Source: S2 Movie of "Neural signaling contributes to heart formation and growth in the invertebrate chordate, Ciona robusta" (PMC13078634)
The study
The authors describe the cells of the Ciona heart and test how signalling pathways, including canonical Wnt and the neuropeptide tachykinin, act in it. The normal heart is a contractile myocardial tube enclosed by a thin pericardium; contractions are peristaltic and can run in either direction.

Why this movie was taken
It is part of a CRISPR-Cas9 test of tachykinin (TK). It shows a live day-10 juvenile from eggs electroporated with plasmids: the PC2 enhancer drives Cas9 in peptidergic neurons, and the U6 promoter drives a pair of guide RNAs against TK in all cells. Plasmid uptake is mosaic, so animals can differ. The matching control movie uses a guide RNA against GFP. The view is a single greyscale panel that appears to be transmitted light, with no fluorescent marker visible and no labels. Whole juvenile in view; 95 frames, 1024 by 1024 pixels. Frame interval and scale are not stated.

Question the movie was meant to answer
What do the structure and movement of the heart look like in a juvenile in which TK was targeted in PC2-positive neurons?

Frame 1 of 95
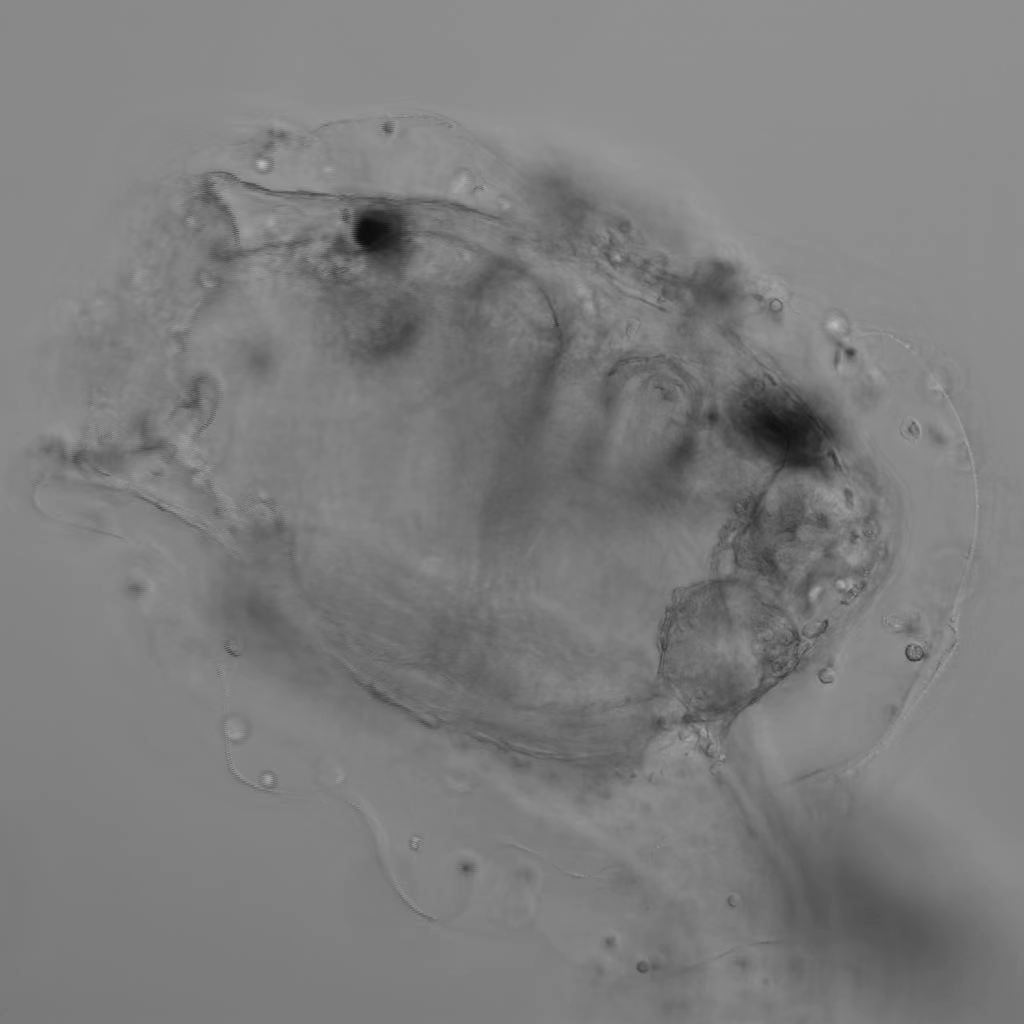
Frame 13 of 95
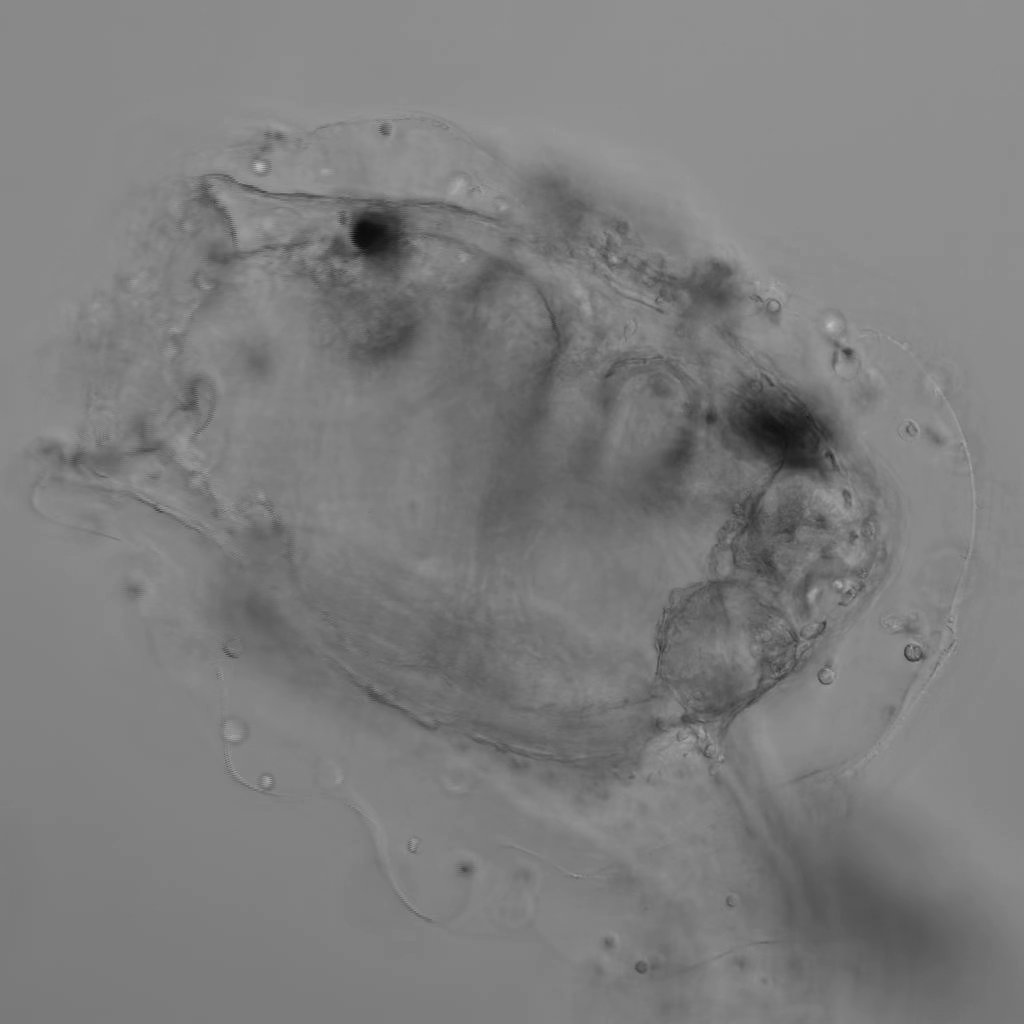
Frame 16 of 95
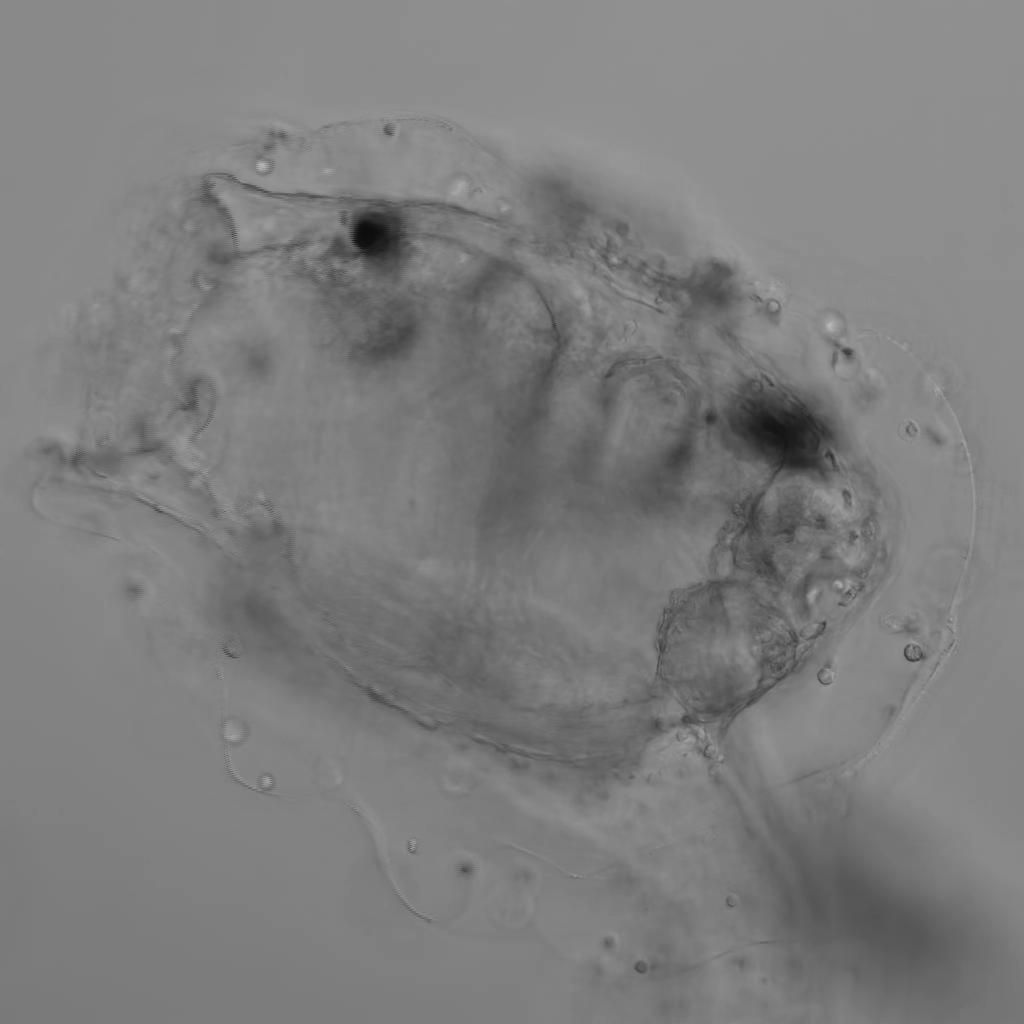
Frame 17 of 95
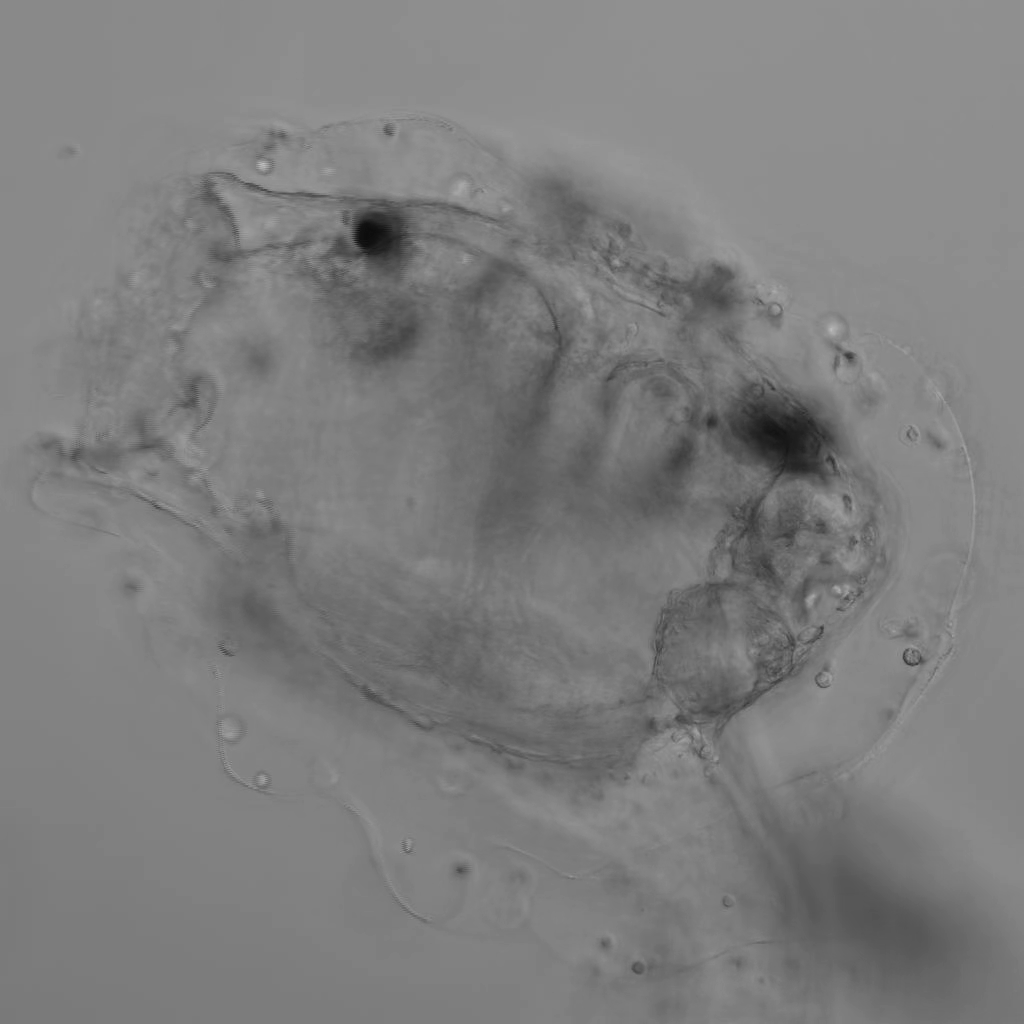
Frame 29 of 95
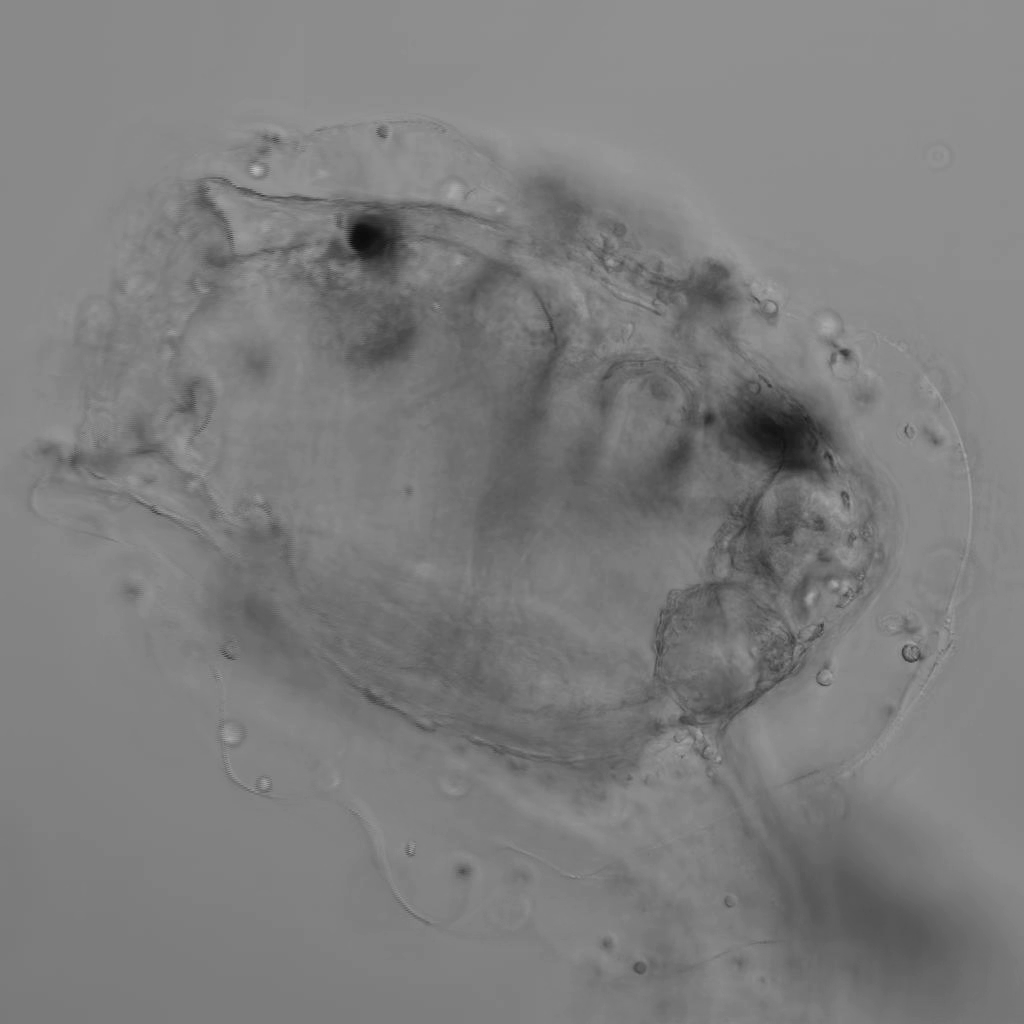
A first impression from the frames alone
Probable myocardium is bunched in a knot that still contracts locally, with no visible peristalsis. Frames: a granular knot about a third of the sac's width tightens and loosens throughout (for example tight at 9, 14, 39, 60, 84, 94), while the rest of the sac stays clear, keeps its outline and shows no travelling constriction. Known: a normal Ciona heart is an open tube with peristaltic waves. Inference: the muscle stays excitable but tube form or coordination is lost. If this follows TK targeting in neurons, a neuropeptide may help maintain heart shape. One mosaic animal cannot establish that.

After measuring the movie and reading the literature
Small twitching remnant inside an empty heart sac
In one tachykinin-targeted sea squirt juvenile the heart sac is nearly empty and only a small clump on its rear wall keeps twitching, which matches the "small rudiment" of beating heart cells the authors themselves describe.

Three things cannot be tested here: that the clump is muscle (no marker), that tachykinin was cut in this animal (no genotype, and the authors could not amplify the TK locus to check their guides), and how the state arose (no earlier time points). Everything below concerns one animal.

A day-10 Ciona heart is normally a muscular tube filling the pericardial sac and squeezing in travelling waves. In this juvenile the sac is present but looks almost empty. A granular clump sits on its rear wall, at the hinge with the body wall.

The clump moves locally. In two quiet stretches, 75% and 73% of its pixels fluctuate by more than 1%, against 9% and 3% of the rest of the sac. Its tight state returns most strongly every five frames in both stretches, a pattern seen in none of four other regions. The rhythm is not secure: a spectral shuffle test was not significant (p 0.12-0.44), the beat is close to the frame rate, and the frame interval is unknown. A small wave within the clump is not excluded.

In 2 of 2 control movies nearly the whole sac moves (85-87% in S1, 98% in S3, against 17-23% here) and constrictions cross a complete tube. S3 is noisier, but the contrast holds against its own background. In the one receptor crispant a clump with strands lies in a mostly clear sac, but body motion hides whether it moves by itself.

The observation stands. The interpretation stands in part: a missing tube with a still-active remnant fits. "Bunched", and a role for the peptide in keeping heart shape, go further than the movie, since few formed or few surviving cells would look the same. The paper favours failed formation while allowing a role in maintenance.

The source paper already reports this. It describes hollow sacs in which beating cells are "either completely absent or restricted to a small rudiment", citing this movie, shows an unlabelled clump in Fig 7A' that may be this animal, and counts 24/64 abnormal TK crispants against 2/64 controls. The preprint says the same.

Little is left. The movie legend omits the beating, and the schematic puts the rudiment opposite the undifferentiated line, whereas here it is on the rear wall. Whether such remnants beat without the end plexuses, reported missing in 8/8 receptor crispants, is a fair question that one unmarked animal cannot answer.

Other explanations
1. Open tube at another depth, about 4%. Against: 91-97% of the sac outside the knot stays below 1% fluctuation, whereas in S1 a beating tube moves 85-87% of it. No optical sections exist to settle it.
2. Blood cells or other non-muscle cells caught at the wall, about 5%. Against: the mass keeps its arrangement and returns to the same tight state. No marker to settle it.
3. Passive motion from gut, body wall or drift, about 4%. Against: these regions move less and lack the lag-5 pattern.
These three compete with the rudiment reading. Two further questions sit inside it:
4. Cause: spontaneous malformation rather than TK editing, about 8% for this animal, taken from 2/64 background against 24/64.
5. History: a complete tube that collapsed (the reader's "bunched") rather than few cells formed or surviving; about 10-15%, not testable in one 95-frame movie.

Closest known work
Nearest: PMC13078634, the source (opened: passages, Fig 7, S8, supplements). Same finding, same movie cited. Left over: the beat pattern and the rear-wall position of the remnant in this one animal.
PMC12247680, its preprint (opened): same sentence on a beating small rudiment.
PMC5023151, Ciona heart review (opened): normal juvenile heart; no such rudiment in the passages read.
Six searches gave nothing closer; other hits were seen only as titles and openings.

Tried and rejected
Beat rate against controls: dropped, frame interval unknown and knot beat near the sampling limit. Phase map for a wave inside the knot: patchy, uninformative. Spectral shuffle test: not significant, p 0.12-0.44. Maximum-lag permutation p: small in every region, so not used. Measuring S4 on its calmest 79 frames: still swamped by body motion and an edge-padding streak, so S4 counts only by eye. Repeated frames in S4: 1 near-identical step of 197, so its still stretch is not a splice.

